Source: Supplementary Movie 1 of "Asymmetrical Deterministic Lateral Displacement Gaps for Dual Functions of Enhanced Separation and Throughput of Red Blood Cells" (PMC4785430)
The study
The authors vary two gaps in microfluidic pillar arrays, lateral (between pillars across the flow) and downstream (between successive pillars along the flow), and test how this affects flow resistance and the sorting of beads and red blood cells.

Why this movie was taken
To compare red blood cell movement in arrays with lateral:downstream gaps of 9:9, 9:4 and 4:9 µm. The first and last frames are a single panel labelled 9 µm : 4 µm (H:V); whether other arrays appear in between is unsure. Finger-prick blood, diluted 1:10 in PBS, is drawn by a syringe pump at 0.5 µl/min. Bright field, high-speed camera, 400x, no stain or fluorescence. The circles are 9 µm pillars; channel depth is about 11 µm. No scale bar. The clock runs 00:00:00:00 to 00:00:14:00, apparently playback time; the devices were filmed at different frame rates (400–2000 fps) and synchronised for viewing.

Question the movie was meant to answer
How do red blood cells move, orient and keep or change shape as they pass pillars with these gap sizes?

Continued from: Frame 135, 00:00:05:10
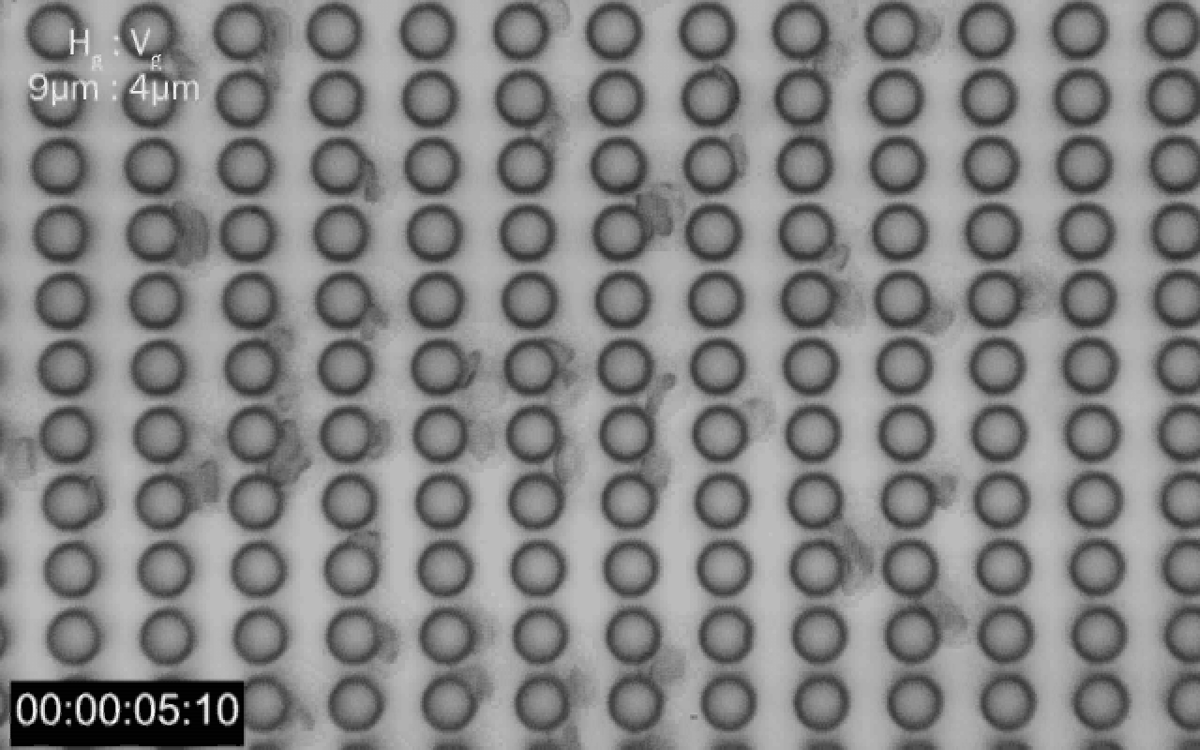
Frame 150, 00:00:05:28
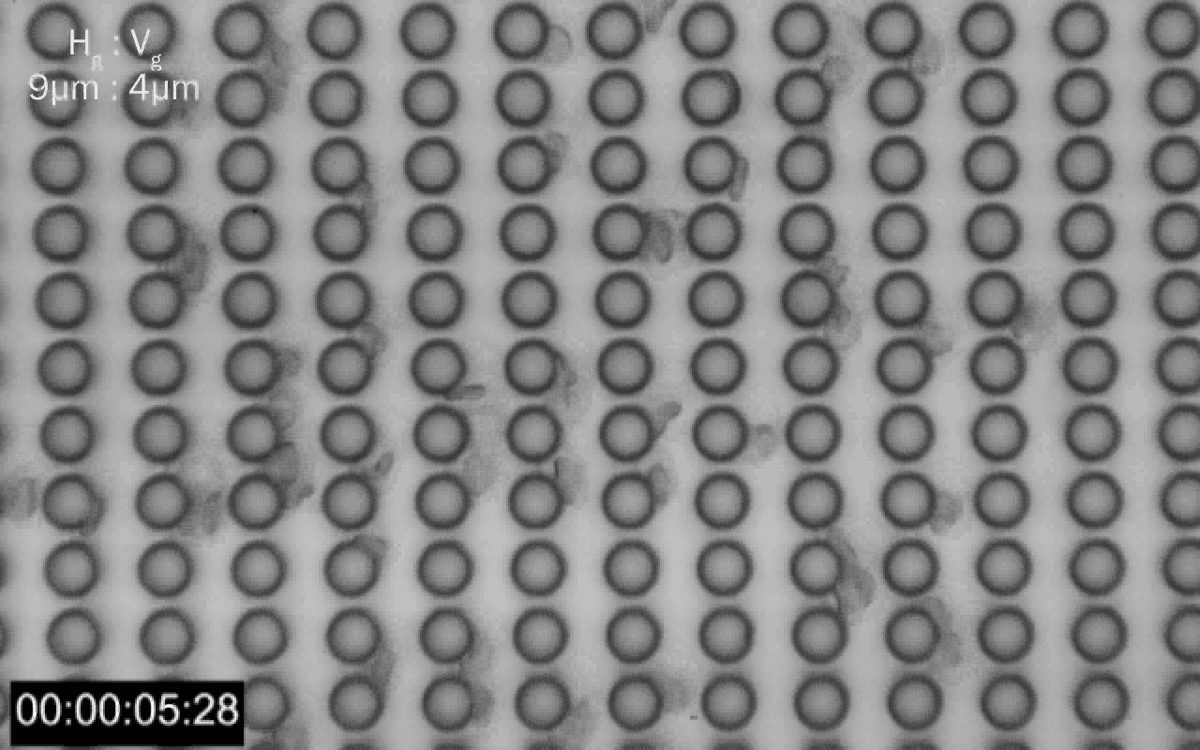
The red cells do not all turn at the same gap, so the pillars favour turning without forcing it at every row. Left of centre, the slender cell beside the pale discs, which had lain along its flank, swings crosswise at the next 4 µm gap while advancing about 4–5 µm. Its outer end is probably carried ahead while the inner end lags beside the post. The narrow cell that had just levered upright one column further left behaves differently: it slides lengthwise past its next gap without flipping. The rod-like cell also tilts from near upright to strongly oblique at a pillar shoulder, confirming that its earlier edge-on alignment was temporary. A rounded cell further left becomes narrow and oblique as it leaves its flank, fitting rotation to edge-on, folding or both.

No crossing is visible. The wedge-shaped cell that had been held lower down now sits compactly on the lane-side shoulder of the next pillar, so it too is bumped after a delay. The thin arc near the top has slid from shoulder to flank. A cell further from the posts at the left edge gains about 8 µm while most flank-hugging cells gain 4–5 µm, again consistent with slower flow near pillars.

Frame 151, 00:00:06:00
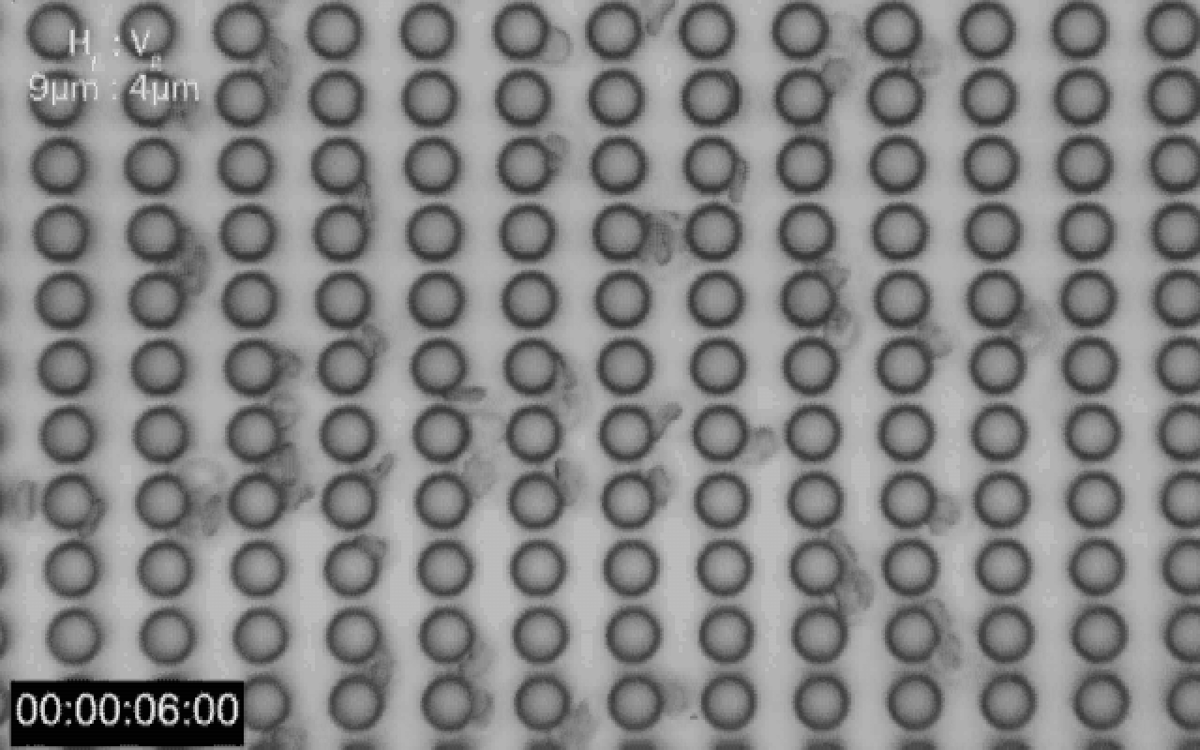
The red cells have not measurably moved over these two clock frames: the narrow crosswise cell left of centre still has its inner end at the 4 µm gap, the oblique cells keep their tilt, and none has crossed. This is too short to tell holding from slow transit.

Another compression refresh reveals cells that were nearly invisible. Pale, rounded discs now have outlines in the lanes toward the left, beside darker cells, and a faint contour just downstream of the crosswise cell is probably another. Light crosses only 2–2.5 µm of a face-on disc but up to about 8 µm of an edge-on one, so orientation plausibly explains the contrast. Some dark clusters toward the right now resolve into a rounded rim beside a creased, darker profile, again favouring neighbouring cells over one greatly deformed cell.

My earlier impression that most cells hug the flanks should be softened, because pale face-on cells were probably undercounted.

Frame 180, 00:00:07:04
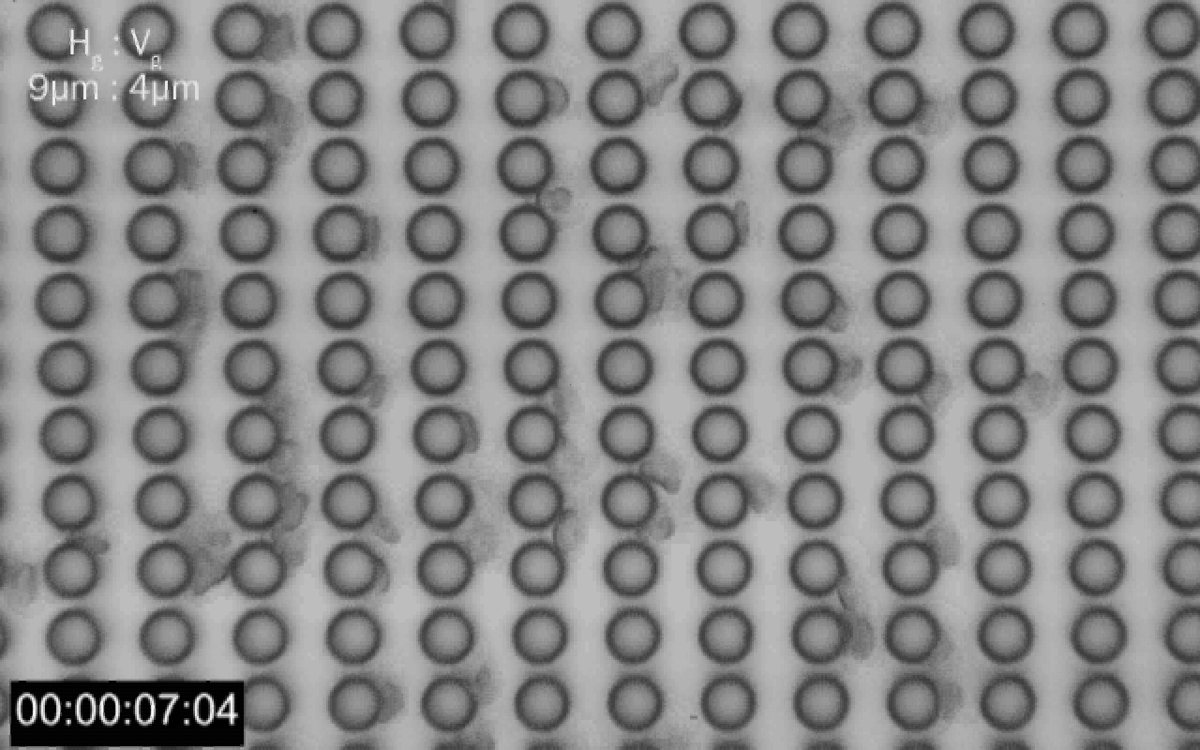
Shear between each post and its lane is turning red cells end over end in a consistent direction. Two slender cells near the middle of the array begin with their outer ends pointing upstream, swing through crosswise and finish pointing downstream, roughly a quarter turn, while their inner ends lag beside the pillar. Faster mid-lane flow probably carries the outer end past the slower inner end. The left-edge cell that flipped at a gap early in the movie now lies crosswise at a gap again, two rows further on and turning the same way. In between it slid lengthwise past one gap, rocking back by roughly 60° without flipping. It has thus made a net half turn between the two flips, which is tumbling, although a full revolution is not yet complete.

The narrow cell left crosswise at its 4 µm gap rotates the same way. It clears the mouth early, then settles upright as a crescent along the next flank after about 7 µm, so it was in transit, not trapped. Its curvature fits bending against the post or a tilted disc.

Most trackable cells advance about 7–12 µm and none visibly crosses, so bumping persists. Further right, near the top, a pale cell still reaches into the gap mouth where it has been held for about two rows' worth of its neighbours' travel.

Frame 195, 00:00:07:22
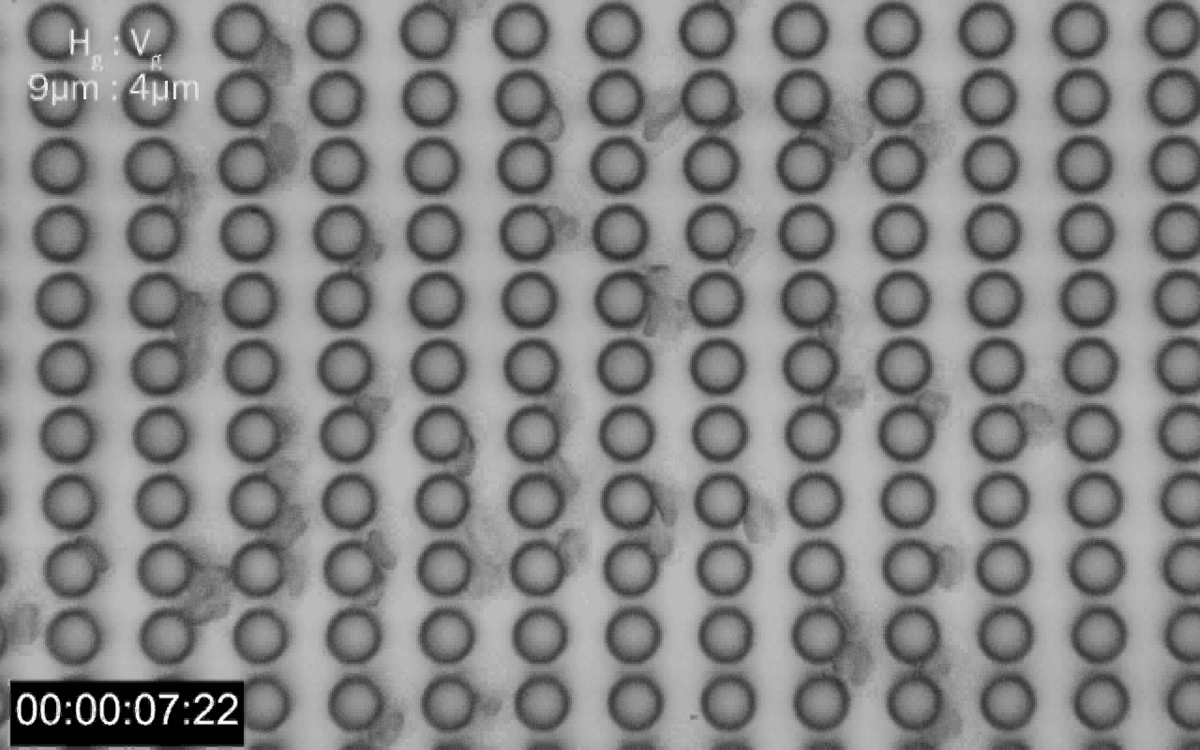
Wall shear is carrying some red cells past the quarter turn seen before, which strengthens the case for tumbling. A slender cell left of centre starts oblique with its outer end downstream, swings upright as it leaves its post, then settles as a wedge on the next pillar's shoulder with its outer end upstream. This continues the earlier turning direction, though folding could add to the wedge shape. A crosswise cell near mid-array likewise swings upright along its flank.

The left-edge cell rolls onto the next pillar's shoulder after gaining only about 2 µm, so it too is bumped. Its net turn since the start is now more than three quarters of a revolution. No crossing is visible. Near the top, the cell seen as a thin arc has worked down to the underside of its post, and its leading edge is entering the next 4 µm gap, so the same slow cell is being caught again.

The crescent lying along its flank slides about 5 µm and stays curved, so its shape can persist over part of a row. One row lower, a trailing cell gains about 5 µm and closes on a leader that gains 2–3 µm beside the pillar. Such uneven speeds probably make the crowded clusters, without requiring adhesion.

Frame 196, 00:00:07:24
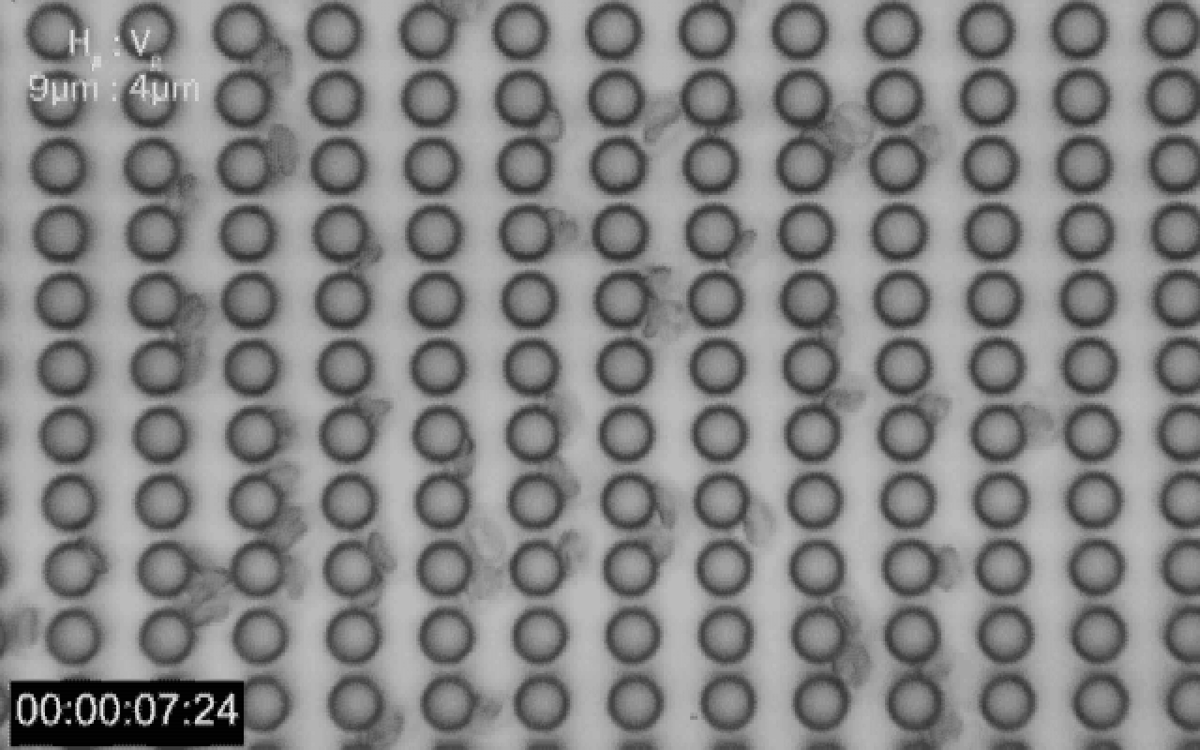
The red cells have not measurably moved over these two clock frames: none crosses a 4 µm gap or changes its tilt, so the interval adds nothing about bumping or tumbling. Another compression refresh does restore detail that bears on cell shape.

A pale disc in the lane left of centre now shows a distinct rim around a lighter middle, as expected of a nearly face-on biconcave cell with a thin centre. At roughly 7 by 9 µm it is slightly oval along the flow, from mild stretching or tilt, so cells can traverse the array without strong folding. A similar rounded rim stands beside a darker profile in the upper-right cluster.

The crescent along its flank now resolves into a dark edge with a paler body, favouring a tilted disc; its persistent curve is therefore weaker evidence of bending than I suggested. In the lower-left cluster, separate creased outlines nearly span the 9 µm lane, probably several cells crowding together, though folding remains possible.

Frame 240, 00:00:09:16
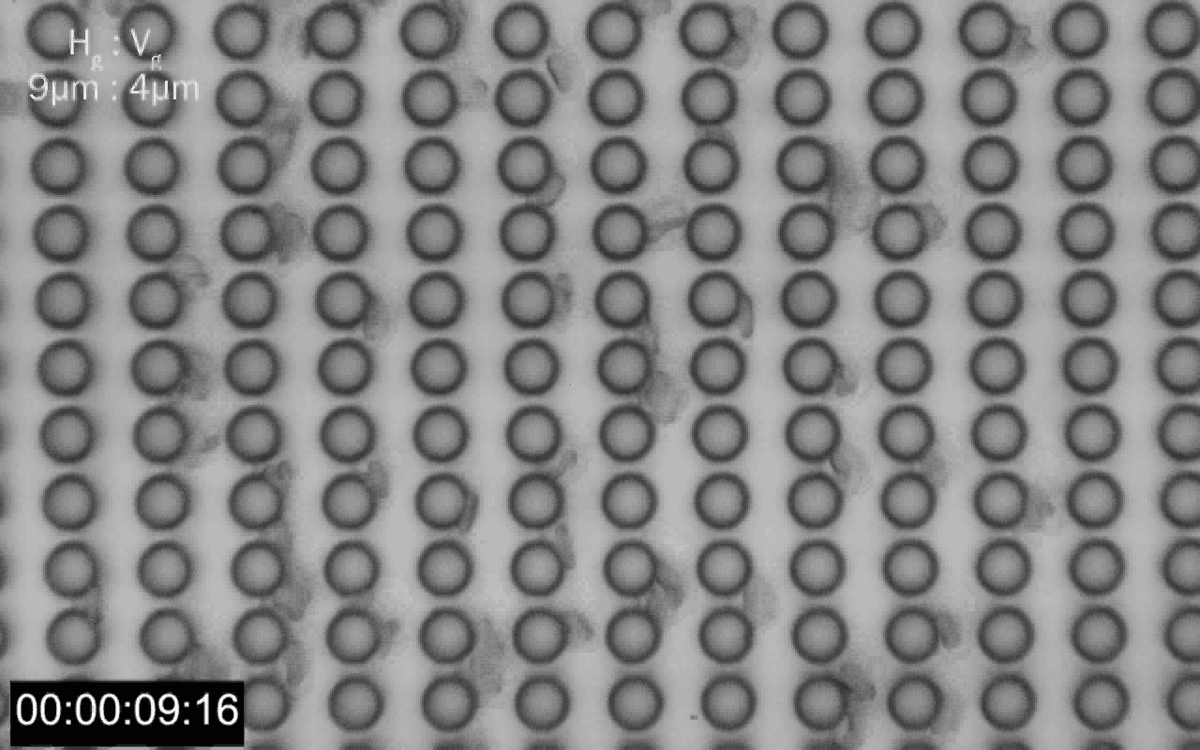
Shear between post and lane is turning red cells through most of their cycle within about one row. A wedge-shaped cell left of centre starts on a pillar's shoulder with its outer end upstream, swings through crosswise to point downstream, then stands nearly upright on the next shoulder, about 13 µm on. The left-edge cell again lies along a flank, completing one net revolution since the start of the movie, in the same direction. Right of centre, a narrow cell also passes its 4 µm gap crosswise, then settles as a crescent along the next flank.

The pale disc in the lane left of centre gains roughly 14–20 µm against about 10 µm for the slender cell beside it. Near mid-field, a paler disc draws ahead of a darker, slender companion, so uneven lane speeds can also loosen clusters.

Two cells have entered downstream gaps from the lane side. Near the top, the slow cell once seen as an arc turned crosswise at the gap below its post and now lies almost wholly inside it. At lower left, a cell slid off its flank and now lies crosswise in its gap while a neighbour passes by. Both are nearly stationary, as expected where flow between posts is weak. Elsewhere, tracked cells remain in their lanes.

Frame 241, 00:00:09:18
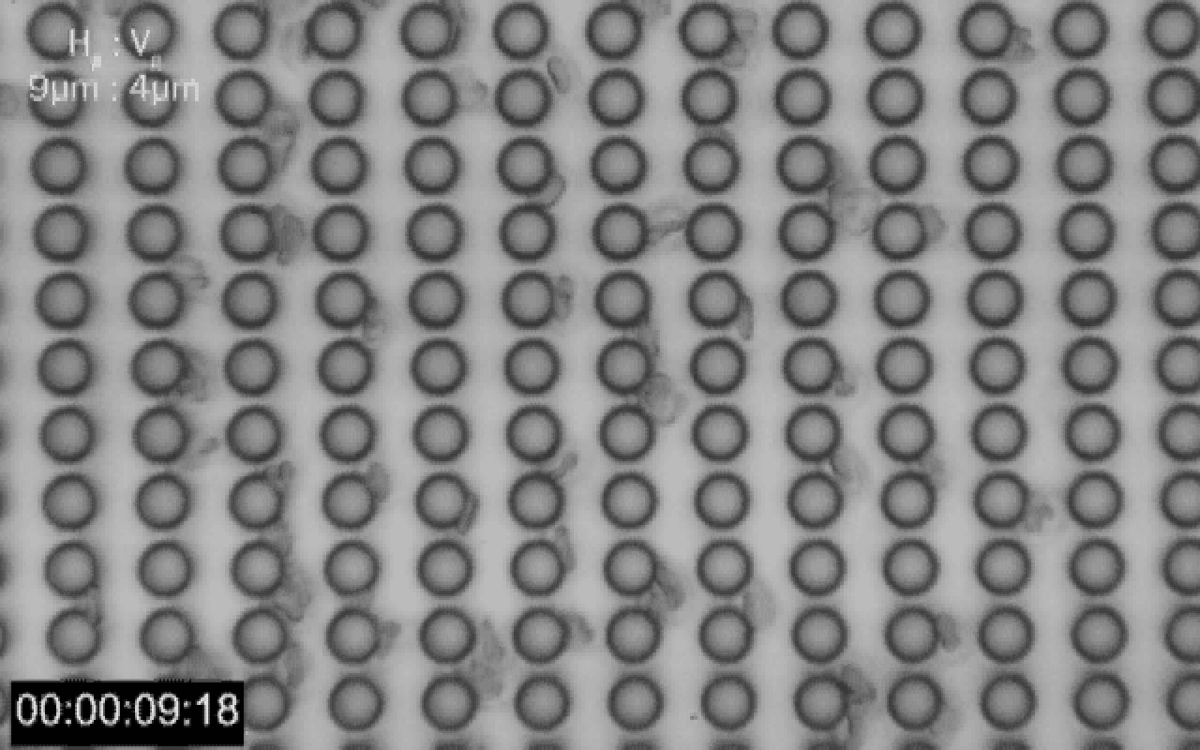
The red cells have not measurably moved over these two clock frames. No cell crosses a gap or changes its tilt, so the bumping and tumbling evidence stands as it was.

Another compression refresh sharpens cell shape. A slender cell against a flank left of centre, roughly 8 by 3 µm, now shows two fine parallel edges, as expected of a nearly unfolded disc seen edge-on; two stacked cells are less likely at that width. Pale discs near mid-field and toward the upper right regain rounded rims, while a cell low in a lane has a tapered, creased outline that could be folding or tilt. Turning without lasting distortion thus coexists with possible bending.

Both cells in the downstream gaps survive the refresh, so they are not compression residue. Near the top, the profile spans about 8 µm from beyond the gap's centre to its lane-side mouth, the full width of an edge-on disc. At lower left, a fainter profile spans about 7 µm across its gap. Each therefore seems to be a whole cell lying between two posts, but neither has emerged on the far side.

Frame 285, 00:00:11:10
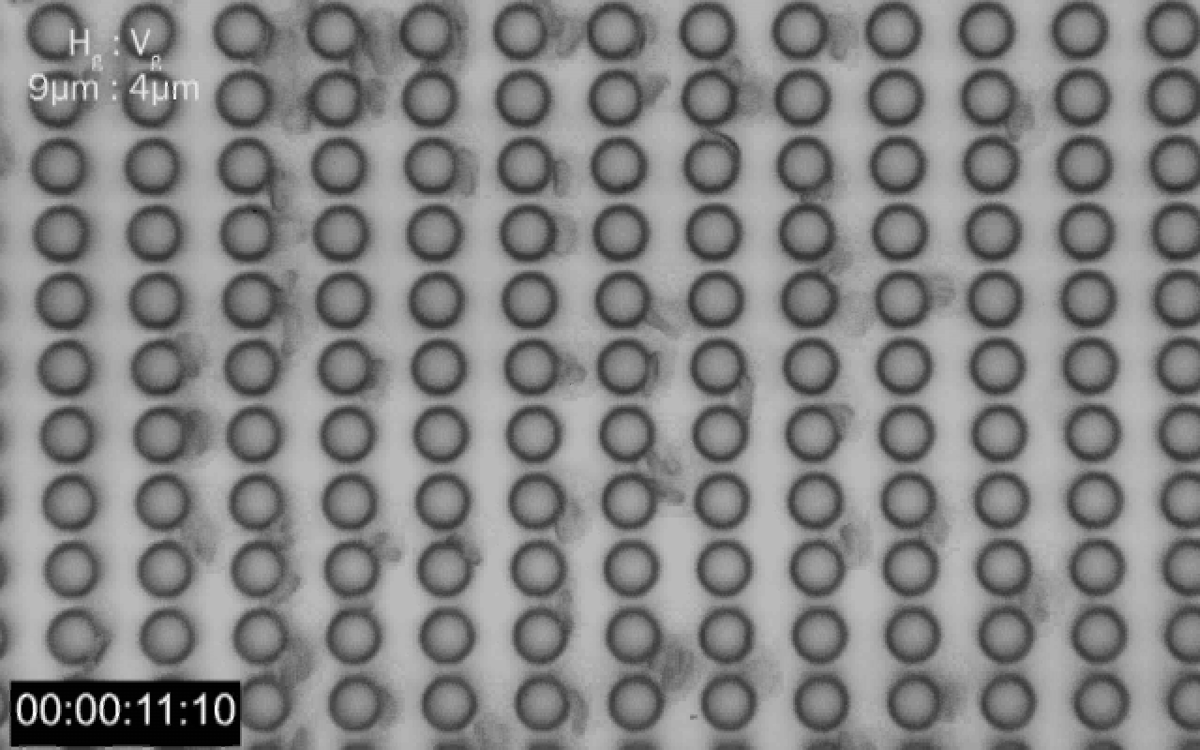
Red cells respond to the post-lane shear in different ways. A narrow, oblique cell left of centre broadens into a paler, rounded profile as it passes onto the next pillar, probably by rolling from edge-on toward face-on. Near mid-array, however, a pale disc becomes darker, creased and lobed over about 16 µm, fitting folding or a tilted disc overlapping a neighbour. Another cell, in mid-lane, stays crosswise through a 9 µm throat and tilts only later, so cells farther from the posts turn more slowly.

The slender flank cell left of centre swings crosswise with its inner end in a 4 µm gap, then reappears compactly on the next pillar's shoulder, still in its lane: another bump. It had slid lengthwise past the gap before, so its flips fall two rows apart.

The 4 µm gaps decide differently for three detained cells. Near the top, the cell inside its gap moves onto the lane-side shoulder of the next post and bends into a thin arc, so it is being released into its original lane. At lower left, the other cell sinks further in until it lies wholly between its posts. Toward the upper right, a third cell curls under its post and pushes its edge into a gap. No crossing is complete, and a denser cluster is arriving at upper left.

